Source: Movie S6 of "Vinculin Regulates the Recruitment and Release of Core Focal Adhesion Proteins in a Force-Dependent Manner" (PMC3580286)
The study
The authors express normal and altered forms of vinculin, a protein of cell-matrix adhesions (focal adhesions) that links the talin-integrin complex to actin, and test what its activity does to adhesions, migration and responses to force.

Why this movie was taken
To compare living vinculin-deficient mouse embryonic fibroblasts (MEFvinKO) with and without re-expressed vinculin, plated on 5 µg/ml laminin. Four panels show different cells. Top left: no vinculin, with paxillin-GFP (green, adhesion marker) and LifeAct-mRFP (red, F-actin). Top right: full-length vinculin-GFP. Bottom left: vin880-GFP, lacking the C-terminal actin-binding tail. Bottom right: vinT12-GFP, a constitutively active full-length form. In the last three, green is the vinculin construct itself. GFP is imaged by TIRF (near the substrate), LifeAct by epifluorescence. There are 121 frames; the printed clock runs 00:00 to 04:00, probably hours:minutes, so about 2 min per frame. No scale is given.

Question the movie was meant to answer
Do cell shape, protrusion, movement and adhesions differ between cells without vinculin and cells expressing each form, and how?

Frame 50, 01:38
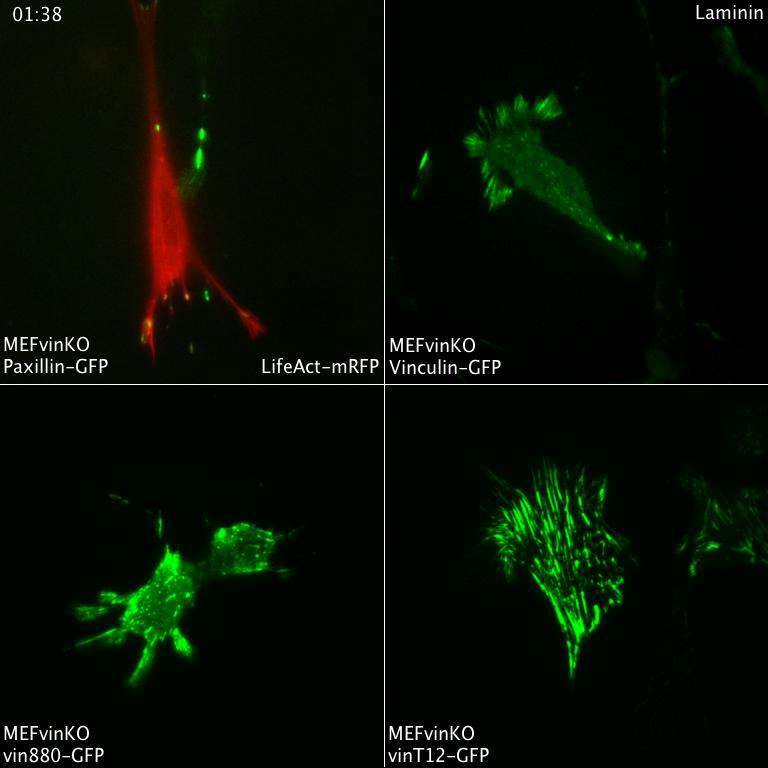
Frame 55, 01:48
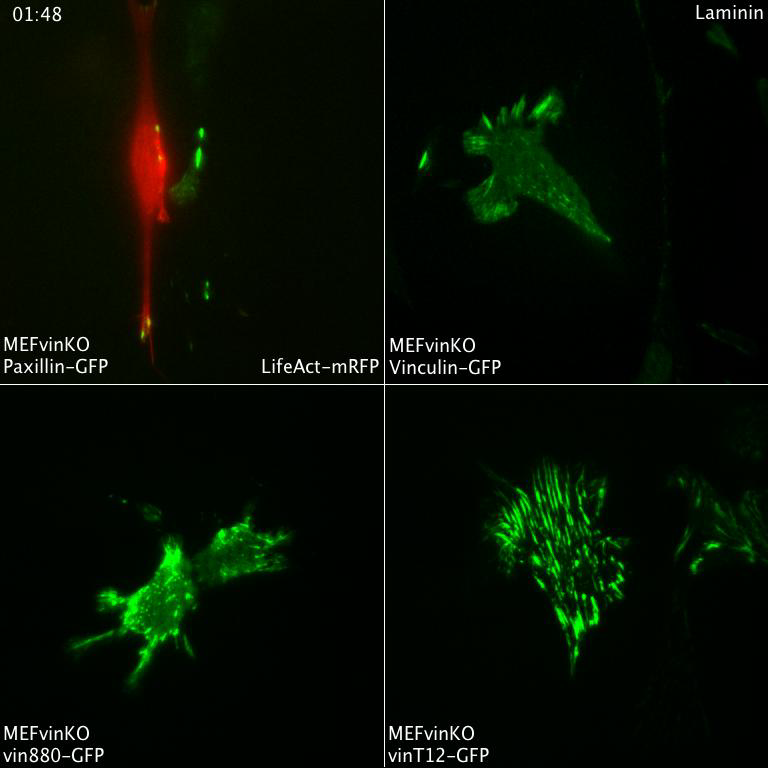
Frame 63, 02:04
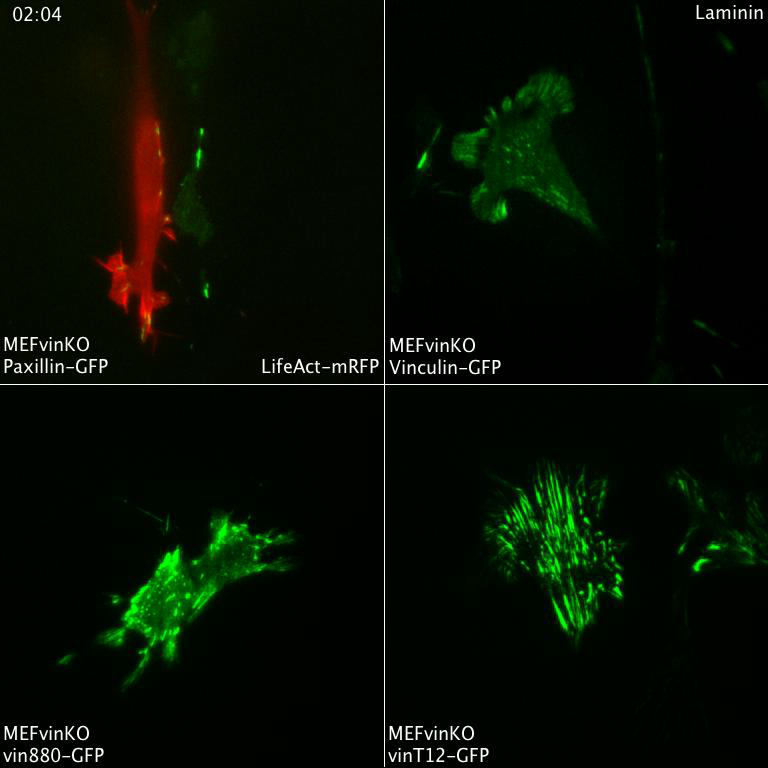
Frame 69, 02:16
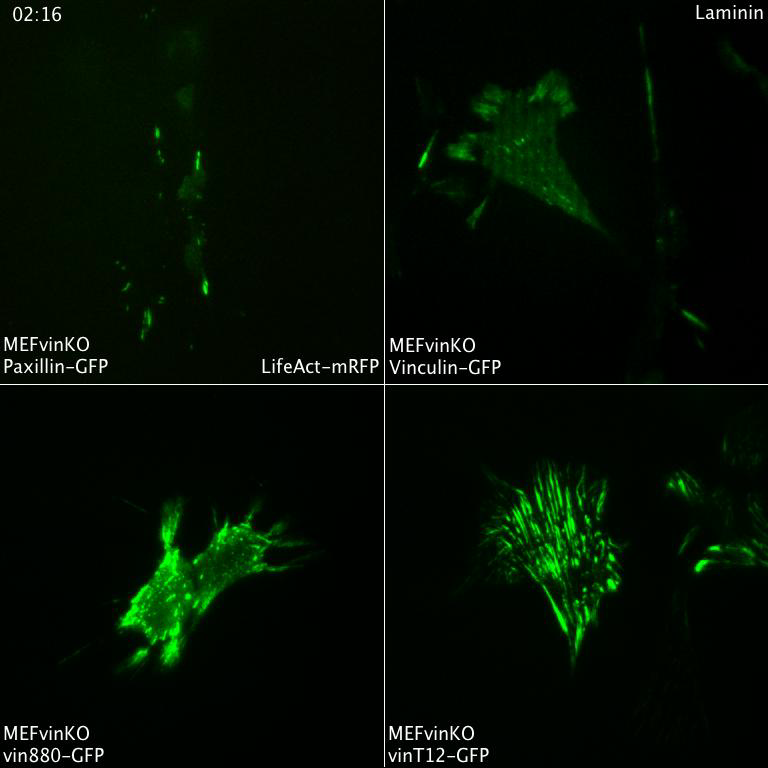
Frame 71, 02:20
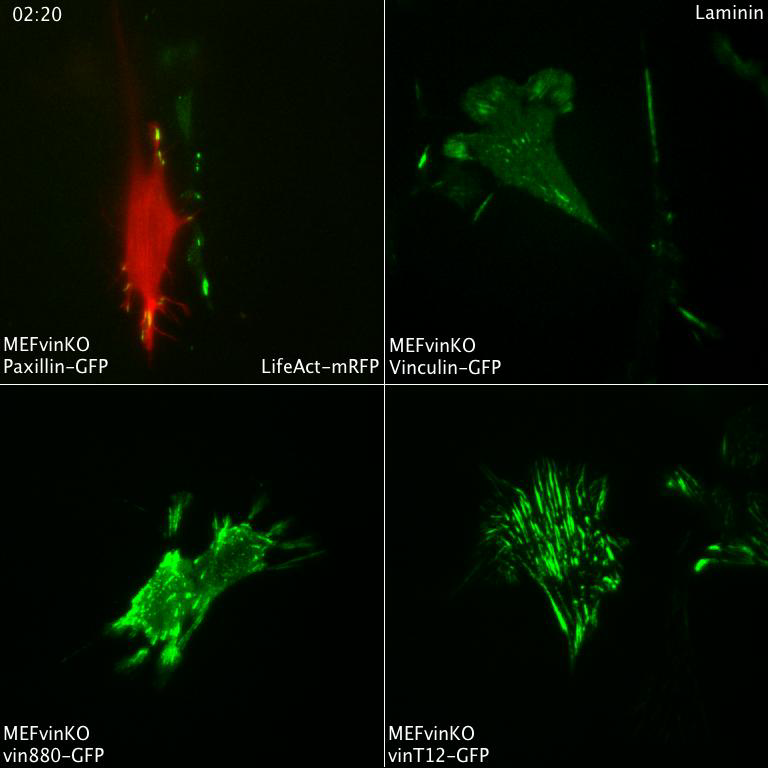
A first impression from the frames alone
The new rear anchor appears under the mid-shaft about 50 min before the old rear lets go. Seen: a small paxillin spot appears beneath the shaft around 01:28, on the rear side of the thick body, and is present at nearly the same place at 01:36, 01:48, 02:04, 02:20 and 02:38. The old rear loses one arm at 02:14-02:18 and its last strand fades by about 02:40. The spindle then ends on this spot, which has brightened, and it lasts to 04:00. The notes report stronger anchors at the new rear but do not trace their origin. Inference: the cell selects its next rear in advance by maturing an adhesion in mid-shaft, and the strand behind fails once that adhesion takes load. This would be a handover of tension without vinculin. Alternative: the spot is incidental and simply the nearest adhesion left when the old rear failed.

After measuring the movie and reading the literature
Early mid-cell foothold becomes part of new rear
In one cell lacking vinculin, a small foothold that formed under the middle of the cell later became part of its new rear, but the old tail had already lost most of its signal before the foothold appeared, so this film does not show that the cell chose its next rear in advance.

Whether this foothold caused the old tail to fail is untested: force was not measured, nothing was ablated, and only one cell and one tail loss (1 of 1) were available. None of the 3 other movies opened could test it.

A crawling fibroblast must give up its old tail and hang on by something else. The first reader noticed that, in a cell with no vinculin, the adhesion holding the new rear was already present under the middle of the cell. That is seen. A paxillin spot is detectable at 01:16, steady from 01:22, and slides slowly toward the front. The old rear's right arm is lost between 02:14 and 02:18 and the last strand is gone by about 02:40. An actin-filled arm ends on the spot, so it belongs to this cell.

The proposed meaning is not supported. The strand's actin signal had fallen from 1971 to 610 units before the spot was steady. The spot then brightened and lost about 80% of its signal at 01:44-01:50 as the body withdrew, while the strand partly recovered. When the body advanced again, the strand and the visible old-rear paxillin fell at about 02:02-02:06, and the spot enlarged at 02:08-02:10. Body movement leads changes in both, so a shared driver is likelier than a handover started by the spot. That is inference from one episode.

Some measurements point the other way. During the spot's first rise the strand fell a further quarter and the visible old-rear paxillin dropped, as a handover would predict, though that anchor lies at the frame edge. Front adhesions also brightened during the spot's second rise, so that rise is not purely local.

Nor did adhesion in mid-shaft commit the cell. Of at least 5 under-shaft adhesions, 1 became a rear anchor. One about 5 pixels away had formed and vanished by 00:18. The final rear also includes a second adhesion, born at about 02:28 on a rearward actin spike, which joined the first.

The paper reports only unpolarized migration and high adhesion turnover for these cells, and the figures and supplement passages examined do not trace rear anchors. Sliding rear adhesions that form de novo or absorb stationary ones are described in fly follicle cells, and rear adhesion sliding in fibroblasts is established. What is left as new is one vinculin-null example in which a rear anchor grows and stays about 100 minutes.

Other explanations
1. Advance selection and handover, the spot's maturation making the old strand fail (about 12%). For: it pre-exists at the later rear; strand and old-rear paxillin fall during its first rise. Against: most strand thinning came earlier; it lost about 80% of its signal at f53-56; at release, strand and old anchor decline before it regrows; a nearby adhesion at f5-10 vanished; the final rear also uses a later adhesion. Untested by ablation or traction.
2. Purely incidental, the rearmost adhesion left (a passive variant inside the 75% explanation). For: 1 of at least 5 under-shaft adhesions persisted, and it was the rearmost at that time. Against: it grew at f65-71, before the last strand was gone.
3. Neighbour-driven release (about 8%). For: the green-only cell passes beside the new rear at about f47-84. Against: no sharp event is locked to it. Not excluded.
4. Substrate hot spot (contributor, about 15%, may coexist with the others). For: adhesions at y 118-124 at f5-10, f27-31 and f39 onward. Against: early one about 5 px away; no substrate label.
5. Artefact: identity swap before f102, focus or bleaching creating the sequence (under 5%). Against: continuous track and LifeAct arm. For: front adhesions share the f62-68 rise and the green background drops slightly at f62; neighbour adhesion has its own dip at f54.

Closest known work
Nearest: PMC8610420 (opened), Drosophila follicle cells with paxillin-GFP. Sliding rear adhesions: 80% arise de novo near the trailing edge, others can arise from stationary adhesions, and 74% merge with at least one stationary adhesion. Same: under-cell and de novo rear adhesions that slide and fuse. Differs: collective fly epithelium, not vinculin-null, no long retracting tail. Left as new: only that such a sequence occurs in one vinculin-null mouse fibroblast.
PMC7463699 (opened): fibroblasts; states rear adhesions are stable and elongated, retraction involves adhesion sliding, and the rear can form before the front. Cites Rid 2005 on the origin of trailing adhesions (not opened; may already describe this origin). Differs: not vinculin-null.
PMC4749554 (opened): H1299 cells with paxillin and LifeAct; Discontinuous migration with large tail retractions, laminin included. Differs: origin of the next rear adhesion not given in passages read.
PMC7407199 (opened): Nckap1-null elongated MEFs adhering at pseudopod tips. Differs: other gene, no rear-anchor origin.
PMC2575793 and PMC3082189 (ids recalled for myosin IIB rear work): could not be opened; leads only.

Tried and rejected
Identity swap up to f102: rejected by track and kymograph; after f104 the numerical track is unreliable and identity is by eye. Belonging to the green neighbour: rejected, the LifeAct arm ends on it. Global brightness change as the cause of the f53-56 drop: rejected, front adhesion signal rises from 7967 to 9411 then; as a contributor to the f65-68 rise: not excluded, front adhesions rise too. No near-identical consecutive frames; f69 lost its red channel and was interpolated for correlations. Strand width was unstable after detachment; the integral was used instead. Saturation makes late brightening a lower limit and makes late spot 1 versus spot 2 comparison unsafe. Level correlations at f41-90 (about -0.96 at lags 0-3) cannot order events because both series trend. The vinculin-GFP panel was viewed but gave no clean tail replacement. Ten literature searches found no report of this exact sequence; the search covers open papers only. Not run: ablation, traction, more null cells.

